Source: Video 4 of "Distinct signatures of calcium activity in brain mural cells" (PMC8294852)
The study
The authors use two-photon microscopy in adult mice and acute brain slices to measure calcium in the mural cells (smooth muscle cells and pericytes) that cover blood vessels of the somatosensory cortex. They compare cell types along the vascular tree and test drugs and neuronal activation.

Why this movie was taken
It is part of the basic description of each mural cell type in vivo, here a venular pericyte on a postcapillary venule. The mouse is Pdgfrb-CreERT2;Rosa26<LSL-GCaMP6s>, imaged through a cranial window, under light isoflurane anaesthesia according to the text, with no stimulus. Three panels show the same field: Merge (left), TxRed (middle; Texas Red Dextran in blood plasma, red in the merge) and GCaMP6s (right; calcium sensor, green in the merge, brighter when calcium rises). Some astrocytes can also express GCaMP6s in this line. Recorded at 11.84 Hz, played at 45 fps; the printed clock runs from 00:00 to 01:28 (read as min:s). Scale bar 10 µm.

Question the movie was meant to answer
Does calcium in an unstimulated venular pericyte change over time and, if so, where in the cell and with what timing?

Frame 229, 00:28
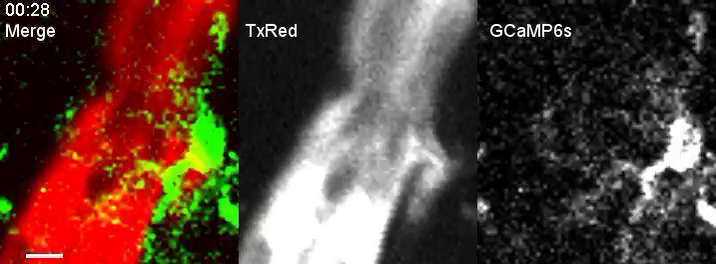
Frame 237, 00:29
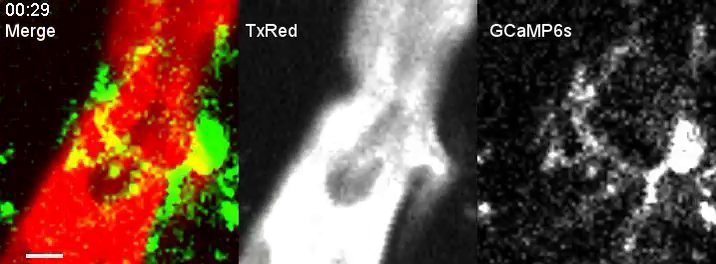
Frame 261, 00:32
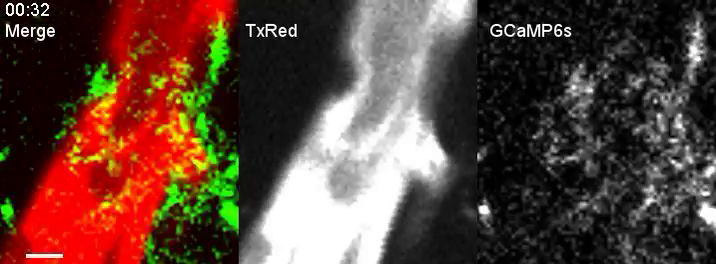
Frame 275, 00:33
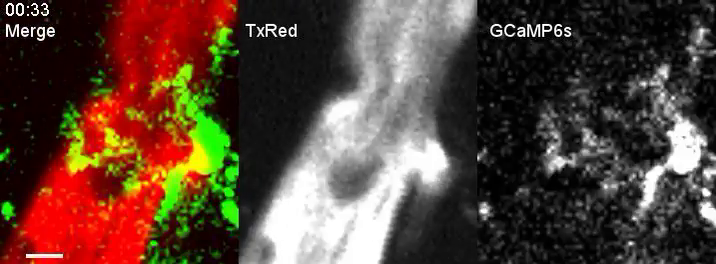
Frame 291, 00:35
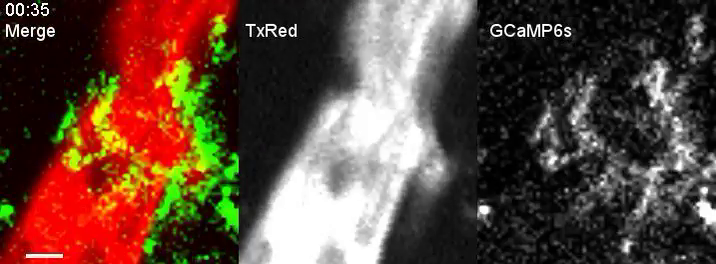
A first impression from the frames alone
A round plasma-excluding cell, probably a leukocyte, crawls along the venule wall toward the narrower end, probably against the blood stream. Seen: a dark body of roughly 10 to 12 µm persists from about 24 s to the end. It moves about 13 µm while red-cell lanes and plasma-rich stretches change around it within fractions of a second, so it is not carried by the blood. Pericyte soma and branches stay in place, so this is not tissue drift. Inferred: an adherent leukocyte crawling. Bright tributary plasma runs toward the wider end, so the path is probably upstream. Known: monocytes and neutrophils crawl in venules, sometimes against flow. The background does not mention leukocytes, so the 'resting' recording may include immune activity.

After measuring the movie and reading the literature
Probable white blood cell crawls along brain venule
In one film made to show calcium in a resting brain vessel cell, an unlabelled body about 12 micrometres wide, very probably a white blood cell, creeps along the inside of the vein at about 13 micrometres a minute while blood streams past it.

White blood cells can stop on a venule wall and crawl along it. This movie, made to show calcium in a resting venular pericyte, probably caught that by chance, but what would prove it is missing: no leukocyte or nuclear label, no z-stack, and flow direction could not be measured.

Seen: one plasma-excluding body (A), about 12 µm across, becomes distinct at about 24 s and moves 14 µm in 63 s, at 13 µm/min, toward the narrower end. Its core is darker than nearby lumen in 254 of 255 raw frames; control spots carried along the same track pass in 11-40 of 255. The place it leaves fills with plasma and the place it reaches darkens. Red-cell lanes around it change from frame to frame. The pericyte mesh shifts by at most about a third of a pixel, keeps its pattern and its sharpness.

Against a perfectly clean account: A's apparent area grows about threefold, only a tapered, fluctuating patch is seen before 24 s, and the upper right wall moves 1.4 µm inward. A may have risen into focus, or the upper vessel may have changed slightly.

Two further bodies are weaker. B, a bump on the upper-left wall, climbs at 12.8 µm/min, unevenly, and gains more area than it vacates; it may lie outside the lumen. C, cropped at the lower-left edge, rests and then slides down. If C is a cell, movement in opposite directions argues against rolling or a shift of the field.

The best explanation for A is a crawling leukocyte (inferred, about 90%). Its speed matches patrolling monocytes in healthy venules, 9-17 µm/min. 'Against the stream' rests on anatomy, since a venule should drain from narrow to wide, and stays unproven. Pericyte processes showed no calcium change while A lay beneath them (p=0.49, one passage), so immune influence on this recording is not shown.

The paper's passages found and the figures of this experiment do not mention or mark such a cell; it states that three weeks' recovery was meant to let inflammation resolve. None of 4 other movies opened shows a comparable mover, but none is a venule.

The behaviour is known: labelled leukocytes crawl with and against flow in mouse cortical venules after microstroke, and monocytes patrol healthy microvessels, brain included. The finding is real, unreported here, and ordinary biology, useful as a caution for 'resting' venule recordings.

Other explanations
(1) Fixed wall fold, carina or out-of-plane structure revealed by focal drift or a vessel shape change, about 5% for A: for - A darkens and grows gradually, upper outline changes, right upper wall shifts 1.4 µm; against - mesh pattern and sharpness constant, start site refills with plasma, C's edge shifts the opposite way. (2) Red-cell clump or flow-separation zone at the junction, about 4%: for - early patch is triangular and fluctuates with lanes; against - later body is discrete and travels 14 µm steadily. (3) Platelet aggregate or small thrombus, about 1%: not expected to creep. (4) Rolling leukocyte: against - rolling cells leave a single plane in 2.3-20 s. For B: perivascular cell indenting from outside or local wall narrowing, about 35%; for - it gains more area than it vacates (564 versus 160 px) and nearby wall also moves. For C: tilt, crop or lane change at the field edge, about 50%.

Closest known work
Nearest: PMC9128835 (opened): two-photon mouse cortical venules, CD45.2-labelled crawling leukocytes, displacement 49±29 µm in 30 min, with and against flow, n=62 crawling and adherent cells. Same organ, vessel class and behaviour; differs in labelled cells and a photothrombotic microstroke. PMC8485030 (opened): review; homeostatic patrolling in microvessels including brain, independent of flow direction, 9-17 µm/min in healthy venules. PMC5742122 (opened): review; patrolling with or against flow; neutrophils biased downstream, T cells against flow. PMC5332504 (opened): CX3CR1-GFP monocytes in spinal cord vessels, about 20-35% against the stream in CFA/EAE mice; few, short tracks in one naive mouse. Abstracts only: PMC6530229, PMC9672103, PMC8962364. Left as new: only an unreported, label-free instance in this movie; no new behaviour.

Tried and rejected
Flow direction by lagged correlation: flat, uninformative. Lumen-change metric to screen other movies: failed as a control (main 0.15; Videos 1, 2, 7 0.25-0.47 from noise and vessel motion), so those were judged by eye. First segmentation of A locked on the left wall in early frames; replaced by a backward tracker. Pericyte calcium change under A: null. Soma calcium: 13 peaks from 8 to 80 s, no visible onset tied to A. A raw-frame persistence test crashed on an array-size error and was rerun.

